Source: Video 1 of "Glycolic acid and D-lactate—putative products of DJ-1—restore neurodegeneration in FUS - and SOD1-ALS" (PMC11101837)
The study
The authors grow spinal motor neurons from iPSCs of ALS patients and healthy donors, and test what glycolic acid (GA) and D-lactate (DL), putative products of the enzyme DJ-1, do to organelles in their axons.

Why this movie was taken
It goes with the figure on axonal mitochondria in FUS-mutant neurons. Neurons matured 21 days in microfluidic chambers; each strip is one microchannel, typically holding a bundle of 5–20 axons. Left column: distal channel end; right: proximal end (cell-body side). Rows, top to bottom: control mock, FUS mock, FUS + GA 20 mM, FUS + DL 20 mM, FUS + GA and DL (1 mM each); treatments lasted 24 h, on both sides. The lines are probably Ctrl1 and FUS R521C, as in the figure. Mitochondria are stained with JC-1, red/green overlay: red reports normal inner membrane potential, green deficient potential (labelled active/inactive). Recorded at about 3 frames per second per channel; this file has 200 frames, clock 0.0 to 119.4 s (about 0.6 s per frame). Scale bar 10 µm.

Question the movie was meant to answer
How do mitochondrial movement, shape and membrane potential compare between control and FUS-mutant axons, at each channel end, and under each treatment?

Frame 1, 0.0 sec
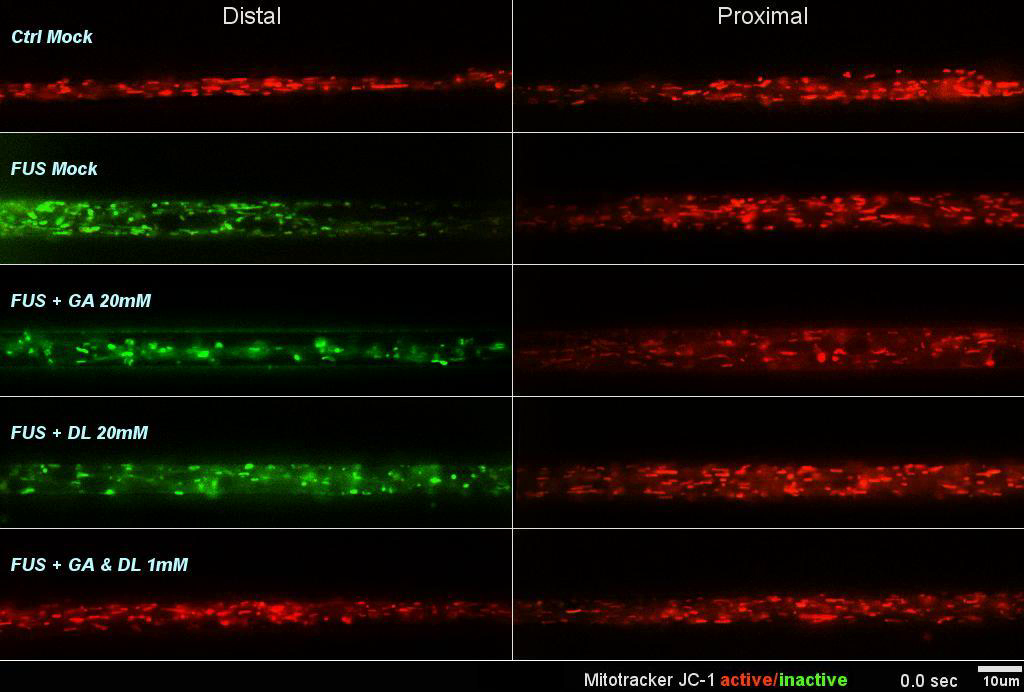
Each microchannel holds a bundle of motor neuron axons whose mitochondria supply ATP and buffer calcium far from the soma. In healthy axons, kinesin carries mitochondria outward and dynein returns them along microtubules, while many stay docked; respiration keeps the inner membrane polarised. JC-1 concentrates in polarised mitochondria and forms aggregates, but remains monomeric where potential is low. The movie asks whether mutant FUS disrupts potential, shape and transport, and whether the putative DJ-1 products GA and DL restore them after 24 h.

Control axons hold polarised mitochondria at both ends, mostly short rods aligned with the axon, as expected for organelles on a parallel microtubule array. Untreated FUS axons are split by position: proximal mitochondria carry aggregate signal, whereas distal ones show almost only monomer, so the deficit is distal rather than axon-wide. GA or DL alone at 20 mM leaves that distal loss in place, with many mitochondria there rounded or clumped, possibly swollen or fragmented. Proximal mitochondria under GA stay polarised but look sparser and dimmer. With both at 1 mM, distal mitochondria are polarised and resemble control, suggesting the two compounds work together, though this is one channel per condition. Motility cannot be judged from a single frame.

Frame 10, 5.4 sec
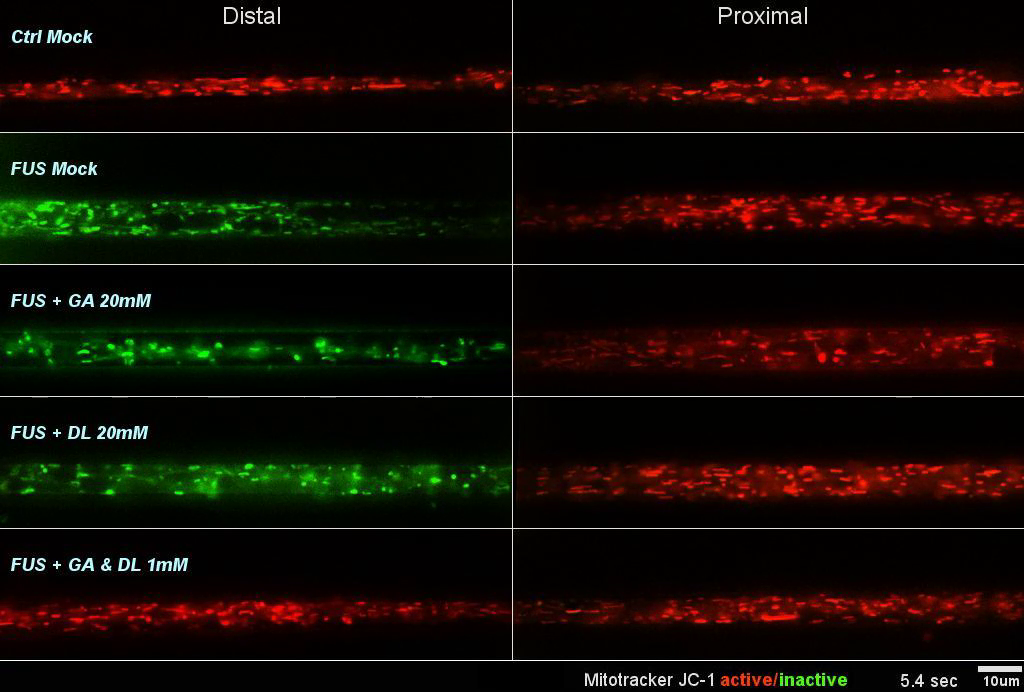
Proximal FUS axons show working long-range transport, with and without treatment. In those given both GA and DL, one long, polarised mitochondrion glides along the bundle toward the distal end, covering roughly 8 µm in 5.4 s, or about 1.5 µm/s. It keeps its shape and JC-1 aggregate signal. A smaller polarised mitochondrion in untreated FUS axons runs the same way at about the same speed. If the soma lies on the same side as in the channel layout, both runs are anterograde, so probably kinesin-driven. Mutant FUS thus does not abolish proximal transport, and the treated run cannot be credited to the treatment.

The distal ends already differ. With both compounds, a polarised mitochondrion travels several micrometres further distally, whereas the depolarised mitochondria of FUS mock, GA and DL hold position. Most mitochondria in every bundle are parked, including the large round bodies in proximal GA axons, and docking on microtubules or actin could explain that. Potential does not visibly switch in any condition, so the distal deficit is a standing state on this timescale.

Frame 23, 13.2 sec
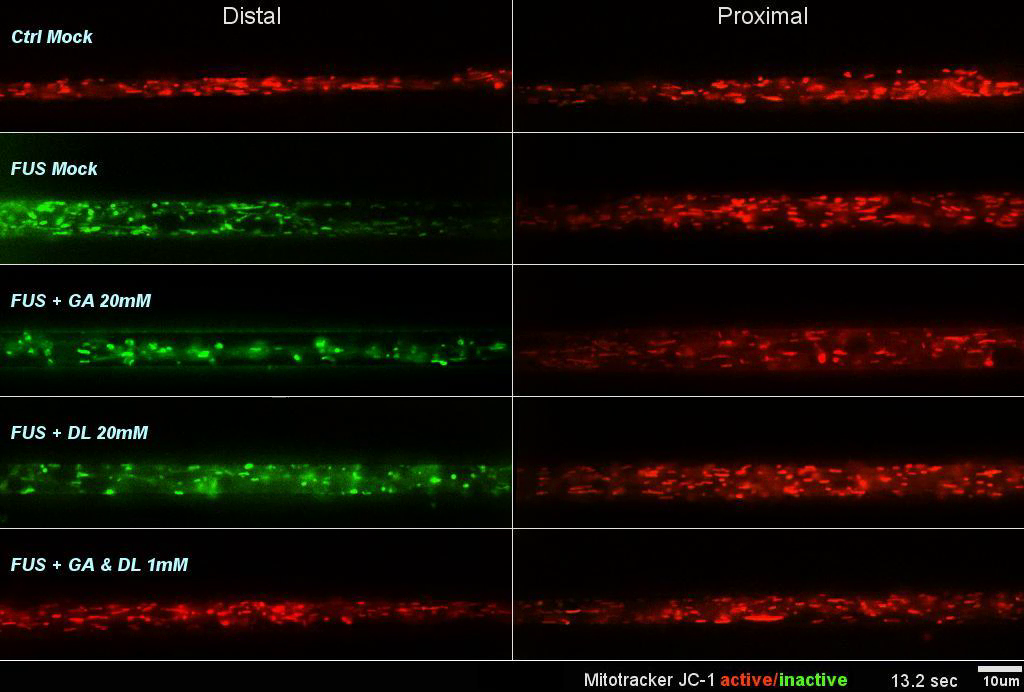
The moving mitochondrion in the proximal axons treated with both GA and DL is still being carried toward the distal end, but more slowly. It advances roughly 4 µm in 7.8 s, about 0.5 µm/s against about 1.5 µm/s before, with little advance mid-interval and a further shift toward the end. It stays long and keeps its JC-1 aggregate signal, so loss of its own potential does not obviously explain the slowing. Stop-and-go motion is usual for axonal mitochondria; here it could reflect fewer engaged motors, brief opposition from dynein, transient anchoring or crowding in the bundle. The small mitochondrion in untreated FUS proximal axons meanwhile keeps running, another 11 µm or so.

At the distal end, axons given both compounds support the same kind of transport: a polarised mitochondrion covers about 12 µm distally at 1.5 µm/s, and a control one shifts a few micrometres. No depolarised mitochondrion in distal FUS mock, GA or DL axons travels in this time. Many polarised mitochondria are parked too, so it is the absence of any traveller, not the presence of stationary ones, that marks the depolarised bundles. The potential deficit persists unchanged.

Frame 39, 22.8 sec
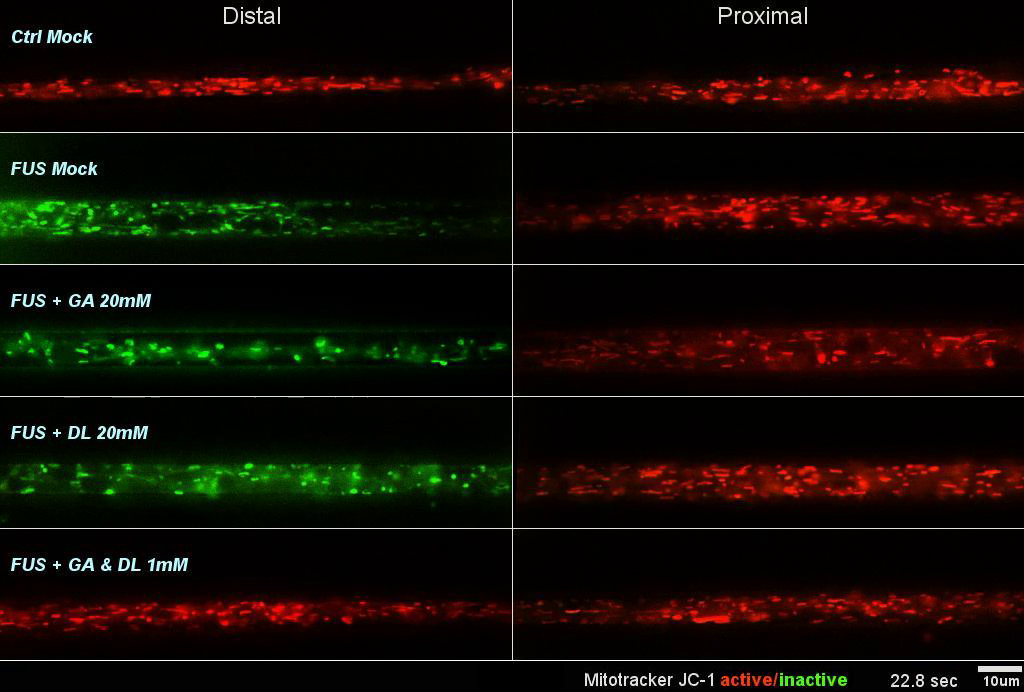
The long, polarised mitochondrion in proximal axons treated with both GA and DL has resumed its fast run, so the earlier slowing was temporary. It travels about 12 µm toward the distal end in 9.6 s, averaging roughly 1.2 µm/s, with most of the advance spread across the interval. It has not reversed, which fits sustained kinesin-driven transport and argues against lasting capture by an anchor. A brief obstacle or motor detachment remains possible. It stays about 8 µm long and keeps its JC-1 aggregate signal, so movement has not visibly fragmented or depolarised it. Neighbours along its path stay put, but in a bundle they may lie in other axons. Untreated FUS proximal axons again carry movers distally, including the small one seen from the start.

Distal control axons also move mitochondria: one slides about 5 µm distally, while a fainter one appears to drift toward the cell body. The distal mover given both compounds slows almost to a pause. The depolarised mitochondria in distal FUS mock, GA and DL axons still do not travel. After 23 s without one run among dozens of organelles, a short shared pause looks unlikely; stable docking or failed transport fits better.

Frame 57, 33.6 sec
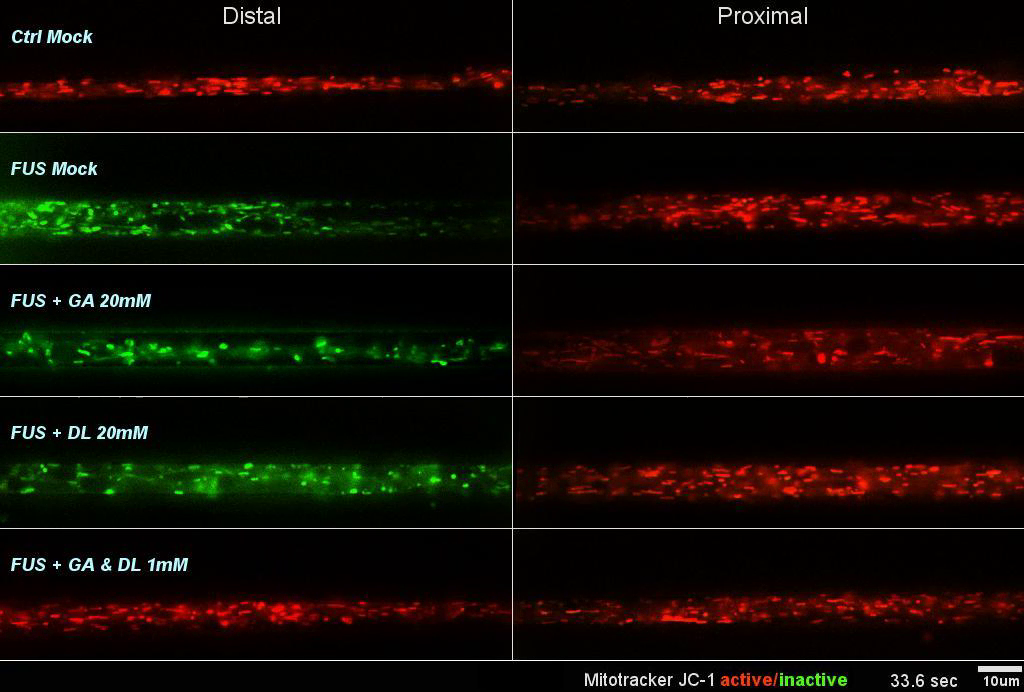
The run slows again in the proximal axons treated with both GA and DL: the long, polarised mitochondrion covers roughly 7 µm toward the distal end in 10.8 s. Most of that advance comes early; it then creeps as it reaches a cluster of resident mitochondria. Overlap with those neighbours makes its later position less certain. It does not reverse, and it keeps its length and JC-1 aggregate signal, so depolarisation is again an unlikely cause. Crowding, transient anchoring or partial motor disengagement are plausible, and a second slowdown makes stop-and-go transport a better description than one steady run.

Other proximal FUS axons are moving mitochondria too. With GA alone, a thin, polarised one enters from the cell-body side at about 31 s and heads distally while the large round bodies stay put, so transport there is not blocked. With DL alone, one moves about 1 µm/s toward the cell body, probably dynein-driven.

At the distal end, polarised mitochondria run in both healthy and doubly treated axons, one at about 1.2 µm/s in control and one at about 1.7 µm/s with both compounds. Depolarised mitochondria in FUS mock, GA and DL still neither travel appreciably nor regain potential.

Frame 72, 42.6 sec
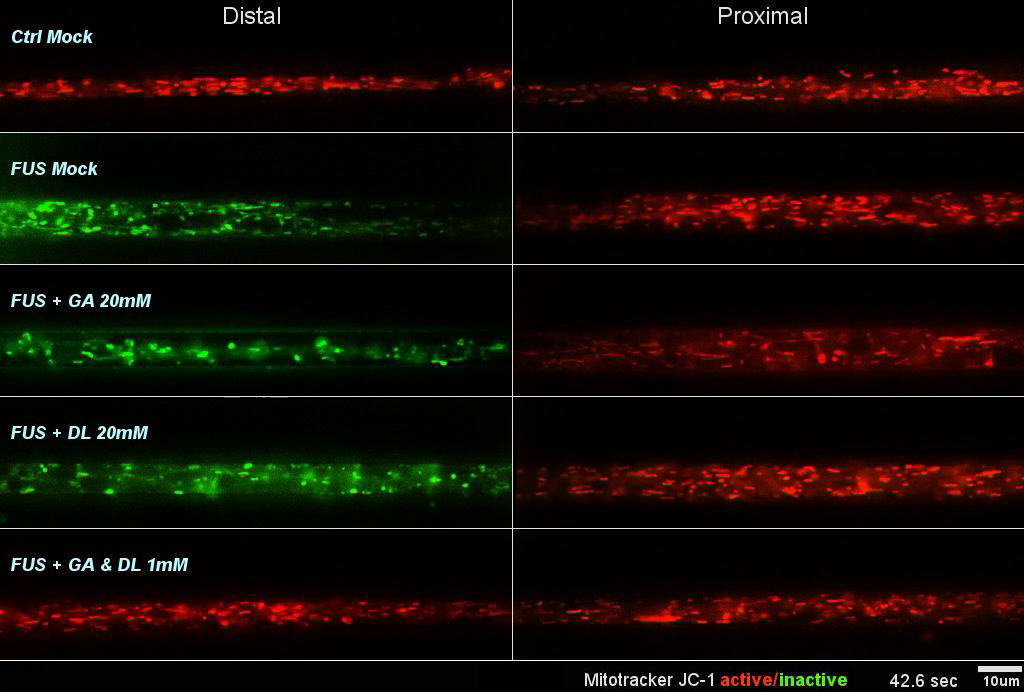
In proximal GA axons, the thin, polarised mitochondrion that entered from the cell-body side runs on distally. It covers about 8 µm, fast for the first 5 s (about 1.4 µm/s) and then slowly as it slides along a line of resident mitochondria and its outline merges with theirs. The large round bodies remain fixed, so GA at 20 mM has not shut down the proximal tracks.

The long mitochondrion given both compounds advances more gently, roughly 5 µm at about 0.7 µm/s, then stalls for the last couple of seconds among the resident cluster. It has not reversed, which favours partial motor disengagement or a local obstacle over capture by dynein. The overlap of outlines is not evidence of fusion.

Proximal DL axons carry traffic in both directions, one mitochondrion moving distally and another about 7 µm toward the cell body. A proximal control mitochondrion starts a distal run at about 38 s. Distally, control and doubly treated axons each move a polarised mitochondrion 12-13 µm at about 1.4 µm/s. Distal FUS mock, GA and DL mitochondria show no such runs and stay depolarised, so lost potential and lost movement coincide in the same bundles.

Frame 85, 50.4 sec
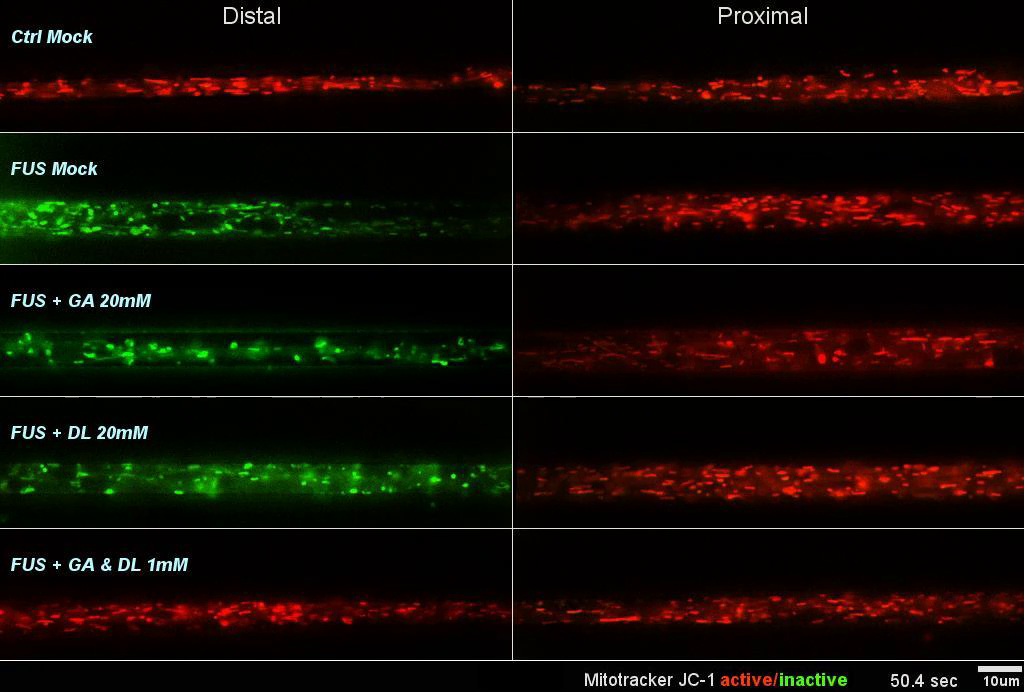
The long, polarised mitochondrion in proximal axons treated with both GA and DL has cleared the resident cluster and is running toward the distal end again. After barely moving for the first second or two, it speeds up and then keeps going, covering about 9 µm in 7.8 s. It emerges thin and still about 8 µm long, while the residents stay behind. Its thickened outline was therefore overlap, not fusion or swelling, and the stall was a passing obstacle or brief motor disengagement.

In proximal GA axons, the thin mitochondrion slides out of the line of residents and moves distally at about 1.4 µm/s; which organelle emerged from the overlap is probable, not certain. The large round bodies stay fixed. A proximal control mitochondrion also runs distally, about 9 µm at 1.2 µm/s, so such runs belong to healthy axons as well.

Distal control and doubly treated axons keep moving polarised mitochondria, roughly 11-12 µm in this interval, and with both compounds another creeps toward the cell body. Distal FUS mock, GA and DL mitochondria remain depolarised, with none running; at most, one GA body creeps at a small fraction of transport speed.

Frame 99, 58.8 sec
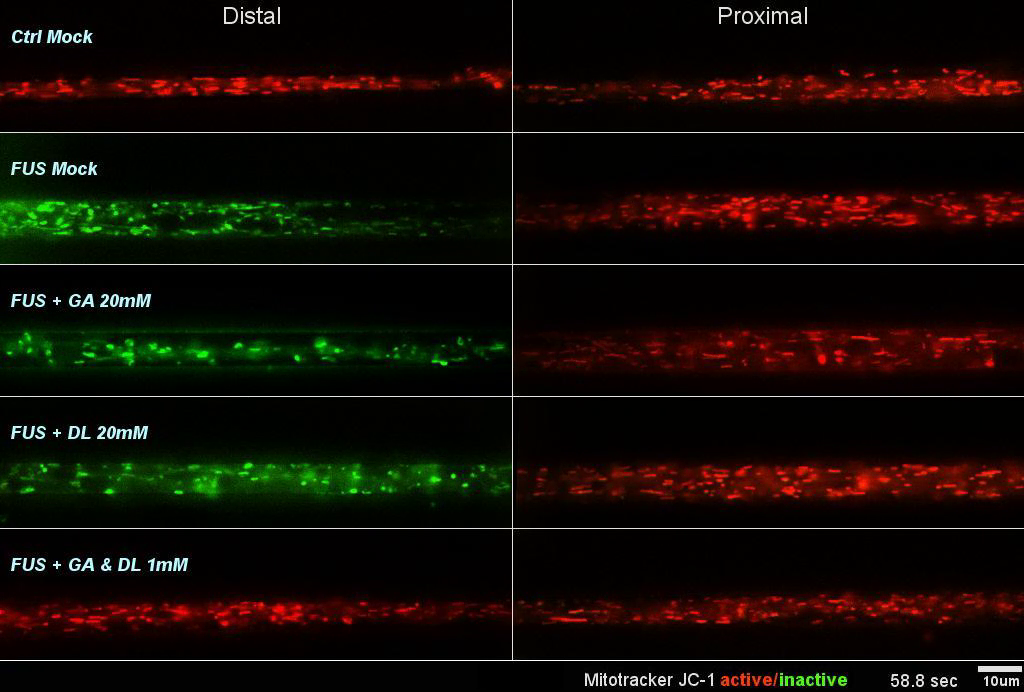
Proximal GA axons can also move a mitochondrion quickly. The thin, polarised one that separated from the bright line travels about 11 µm distally in 8.4 s, about 1.4 µm/s, slowing only as the interval ends. Large round bodies nearby never move, so their immobility probably reflects their own swelling, clustering or anchoring, not failure of the whole track system.

In proximal axons given both GA and DL, the long, polarised mitochondrion keeps running distally without a clear stall, covering about 11 µm (1.3 µm/s) at unchanged length. A control mitochondrion runs at a similar speed, and one enters untreated FUS axons from the cell-body side at about 1.3 µm/s. Fast proximal transport is therefore not specific to the combination, or to treatment at all.

The distal ends are where conditions part. With both compounds, polarised mitochondria run in both directions, one about 11 µm distally and another about 11 µm toward the cell body, and control axons also carry distal runs. With GA or DL alone, or no treatment, distal mitochondria are depolarised and none runs. The combination thus differs in distal movement as well as potential.

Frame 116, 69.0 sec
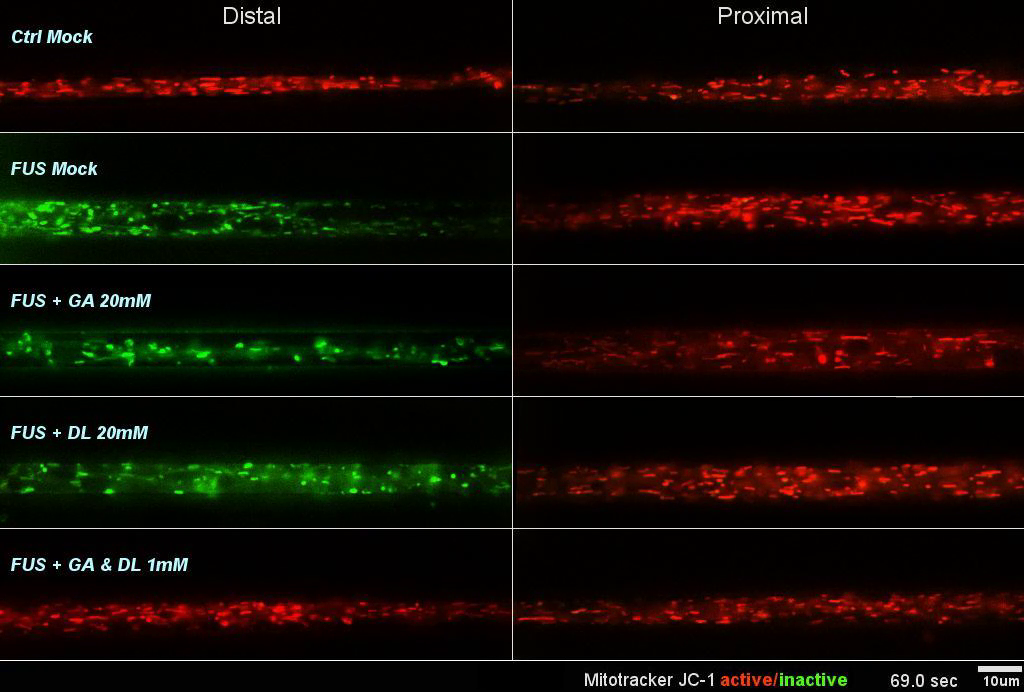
The long, polarised mitochondrion in proximal axons given both GA and DL remains on its anterograde run, again in stop-and-go fashion. It creeps over the first 5 s, then advances more quickly for about 2 s before slowing as its front nears the distal limit of the imaged stretch. The total is roughly 8 µm in 10.2 s, about 0.8 µm/s, at unchanged length of about 8 µm. Recovery after each slowdown fits motors repeatedly disengaging or meeting obstacles while the mitochondrion stays transport-competent.

In proximal GA axons, the earlier mover slips a last 1-2 µm and parks. A second thin mitochondrion, along the bundle's far edge, moves about 8 µm distally past the fixed round bodies and slows. In untreated FUS axons one polarised mitochondrion covers about 17 µm distally, as fast as any treated one.

Distal axons given both compounds pass one mitochondrion outward and another toward the cell body, and a control mitochondrion runs about 10 µm distally. Distal FUS mock, GA and DL mitochondria stay depolarised without a run. Neither state shows reversal after 69 s.

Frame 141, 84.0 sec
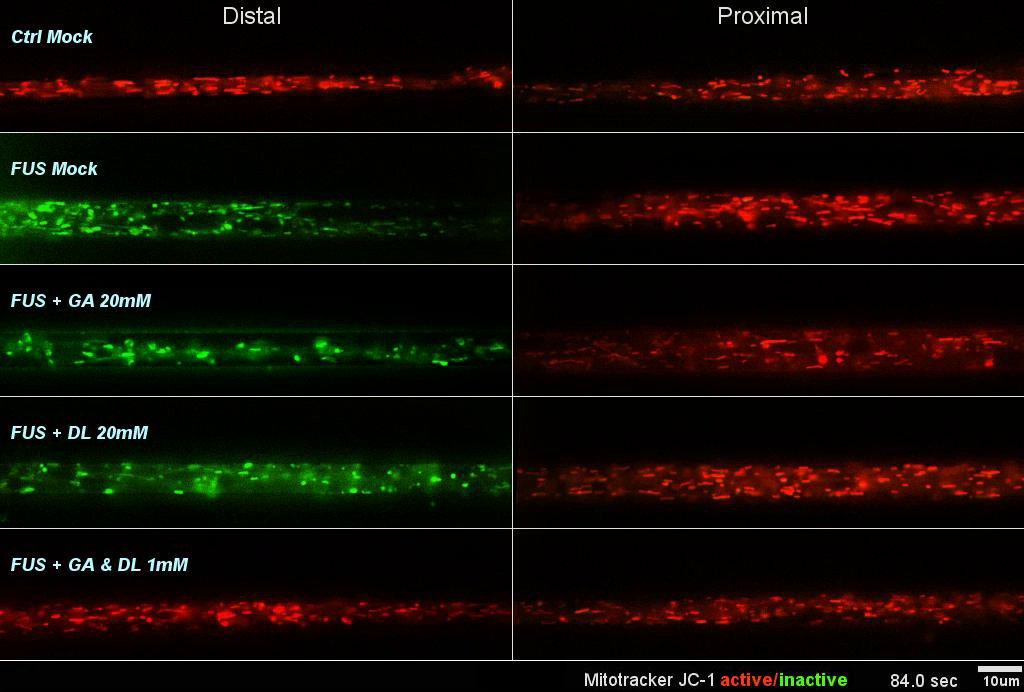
In proximal FUS axons given GA alone, a long, polarised mitochondrion switches from parked to fast transport. It lies almost still beside the large round bodies for another 4 s. It then runs roughly 18 µm distally over the next 11 s, averaging about 1.7 µm/s with no obvious stall and keeping its roughly 6 µm length and JC-1 aggregate signal. This is the mitochondrion that had run up to this spot and parked, so one organelle alternates between docking and kinesin-like runs. The round bodies stay fixed as it passes, perhaps in a different axon.

In proximal axons given both GA and DL, the long mitochondrion completes its anterograde run, sliding out of the imaged stretch by about 77 s. Untreated FUS proximal axons carry another mitochondrion about 22 µm distally.

Retrograde transport is now conspicuous at the healthy distal end: a control mitochondrion enters from the axon-terminal side at about 70 s and travels 28 µm toward the cell body at about 2 µm/s, probably dynein-driven. With both compounds, another resumes such a run at about 76 s after a pause. Distal FUS mock, GA and DL mitochondria remain depolarised and show no runs. Proximal delivery thus coexists with distal arrest, so a general failure of proximal transport is unlikely to explain the deficit.

